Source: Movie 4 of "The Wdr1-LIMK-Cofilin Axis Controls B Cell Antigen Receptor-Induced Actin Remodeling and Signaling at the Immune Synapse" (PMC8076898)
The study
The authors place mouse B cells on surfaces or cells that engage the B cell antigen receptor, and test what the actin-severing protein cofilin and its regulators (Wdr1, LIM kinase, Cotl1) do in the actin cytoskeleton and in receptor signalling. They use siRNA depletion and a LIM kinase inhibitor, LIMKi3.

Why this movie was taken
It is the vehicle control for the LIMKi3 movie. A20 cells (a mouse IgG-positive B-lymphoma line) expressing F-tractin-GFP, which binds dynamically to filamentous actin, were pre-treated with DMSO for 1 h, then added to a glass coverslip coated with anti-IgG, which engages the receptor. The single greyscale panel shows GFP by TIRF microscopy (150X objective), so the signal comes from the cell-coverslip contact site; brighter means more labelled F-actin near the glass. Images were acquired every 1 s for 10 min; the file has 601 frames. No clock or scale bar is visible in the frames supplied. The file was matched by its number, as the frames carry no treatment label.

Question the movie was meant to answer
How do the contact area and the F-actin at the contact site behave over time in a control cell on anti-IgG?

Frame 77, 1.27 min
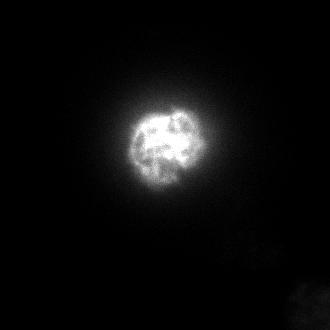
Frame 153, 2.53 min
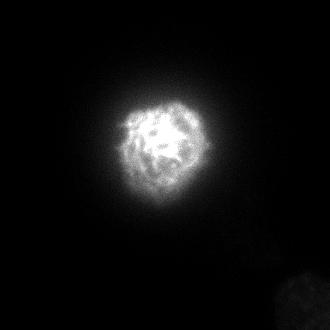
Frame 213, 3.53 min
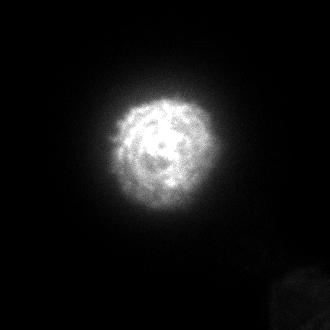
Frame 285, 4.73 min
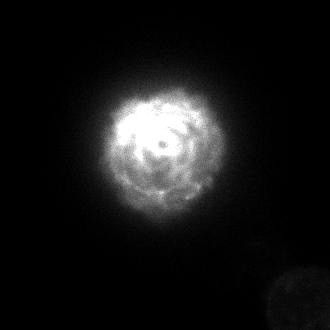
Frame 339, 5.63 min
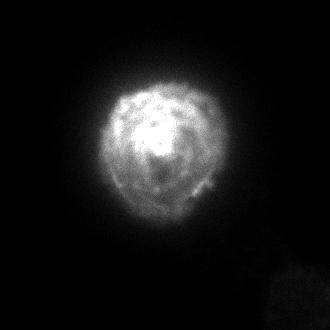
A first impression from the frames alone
The B cell keeps one nearly coverslip-fixed central site that begins as an actin-poor spot and ends as a bright actin focus. Frames: a small dim spot lies near the core's centre in sampled frames from about 0.57 to 5.4 min. It hardly moves on the glass while the footprint grows severalfold, arcs drift inward and other pockets open or close. It is therefore older than the notes suggest, as they stress it from about 3.5 min. It nearly fills by 5.5 min and is faint near 6 min. The last actin focus (7.6 to 10 min) then sits within a few percent of a cell diameter of the same place. Known: B cells gather receptors and polarise the centrosome to the contact, and take up or extract antigen at actin-rich sites. Inference: one structure may organise both states, for example a membrane pit or internalisation site ringed by actin that later closes, a centrosome-associated zone, or the first attachment point. Two duller options are a patch of poor anti-IgG coating and a passive convergence point of inward flow. Saturation makes the hole's size unreliable.

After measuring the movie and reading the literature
A B cell's small, lasting central actin gap
In the one B cell where this was seen, a gap in the actin about a micrometre wide or less stayed near the middle of the contact for over five minutes as the cell spread, and the bright actin dot seen later arose beside the gap, so the gap did not simply turn into the dot.

First, the limits. The sequence was seen in one cell, in 1 of 5 movies. Nothing labels membrane, receptor, clathrin, centrosome or coating, so no mechanism was tested. Whether the spot is fixed to the glass or to the cell's centre could not be settled: it correlates with the footprint centroid positively in x and negatively in y, and the flow centre was poorly located.

When a B cell meets surface-bound anti-receptor antibody, it spreads, actin flows inward, and the middle of the contact later loses actin. The first reader proposed one fixed central site that begins actin-poor and ends as a bright focus.

The first half holds. A dark central spot was tracked in 161 of 161 kept frames to about 5.4 min, and an unseeded linker returned it as this cell's longest dark track. It moved 0.44 um net while the footprint area nearly tripled. It is visible in early frames with little clipping, so it is not a display artefact. Against a stronger claim: it becomes two-lobed at frames 141-189, so adjacent gaps may have exchanged; other pockets in this cell also lasted minutes; and longer-lived pockets occur in 2 of 4 other movies. Its central position is what stands out.

The second half does not hold as stated. The old site becomes bright at frames 377-413, dark again at 437-449, and later matches its surroundings. The focus, linked in 105 of 105 kept frames, traces back to a neighbouring lobe and then sits a median of about half a micrometre from the old hole. At least 15% of the remnant core is that close, so nearness says little about a shared structure.

My preferred but untested reading is a gap in a slow central network, followed by ordinary clearance that leaves puncta. Against it, some inner pockets moved 10-23 px, and slow flow does not explain the gap's roundness. A pit or a centrosome-linked zone remains possible.

The source paper plots this cell's central lanes in Fig 4B, along a line passing close to both features, without describing them in the passages read; it reports central clearance and arcs, and its fixed-cell images show central puncta. The nearest opened paper describes foci ringing an actin-poor centre in contracting primary B cells. What is left as new is small: in one spreading A20 cell, a central gap is traceable from the first frame, and a focus lasts beside it.

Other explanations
1. One structure organises both states (pit or uptake site that closes and becomes a focus). For: compact, central, old; focus about 0.5 um away; the hole site does become bright at 377-413. Against: that brightness is lost by 437-449 while the focus is tracked from a separate lobe; chance nearness is at least 15%. Untested: no membrane or clathrin marker. About 0.12.
2. Centrosome- or organelle-associated zone, or a local lift of membrane out of the TIRF field. For: central and actin-poor; centrosomes polarise to B-cell synapses (abstract level). Against: already present in frame 1. Untested: no marker. About 0.15.
3. Patch of poor anti-IgG coating or first attachment point. For: smaller positional spread than the centroid. Against: the site later carries bright actin; in x it follows the centroid (r = 0.87, slope 0.65), although in y the relation is reversed (r = -0.84, slope -0.33). Untested: coating not imaged. About 0.1.
4. Camera defect or clipping artefact. Against: it drifts, changes shape, vanishes and returns, and is visible with little clipping. About 0.01.
Remainder: none of these. Separately, a hand-over between adjacent gaps at frames 141-189 (about 0.3) is compatible with the best explanation.

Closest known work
NEAREST OPENED: PMC10715734 (keyword passages): in primary B cells, inner F-actin foci form a ring-like structure around an F-actin-poor centre at 4 min, during contraction. Same: actin-poor centre ringed by foci. Left as new: in one A20 cell still spreading, a central gap is traceable from the first frame and a lasting focus forms beside it.
PMC6591008 (opened): same cell line, probe and coating; actin-depleted centre, retrograde flow and arcs; passages read do not follow one gap.
PMC6599028 (opened): central protrusive actin patches where antigen is extracted; soft gel, no preceding gap.
PMC6917489 (opened): many dynamic actin foci on membrane sheets; on glass it cites centripetal flow with central clearance.
PMC9142150 (opened): inward-flowing arcs around centralised antigen in ICAM-1 synapses.
PMC4448150, PMC7890359, PMC8155528: search listing only, not opened; central actin depletion and centrosome polarisation.
My searches found no paper tracking one central gap from first contact, but they match only titles and abstracts.

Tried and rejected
Flow-centre fit: recovered a synthetic point within 0.5 px but failed in most real windows, so it does not separate a flow centre from a glass-fixed site. Hole-centroid correlation: opposite signs in y and x, no verdict. Second cell in the field: too dim and compressed. Brightest-pixel focus search: jumped among lobes before about frame 450, replaced by linked tracking. Remnant segmentation at frames 391-399: leaked into surrounding actin, not used. A radial speed profile and random-seed control were not run.

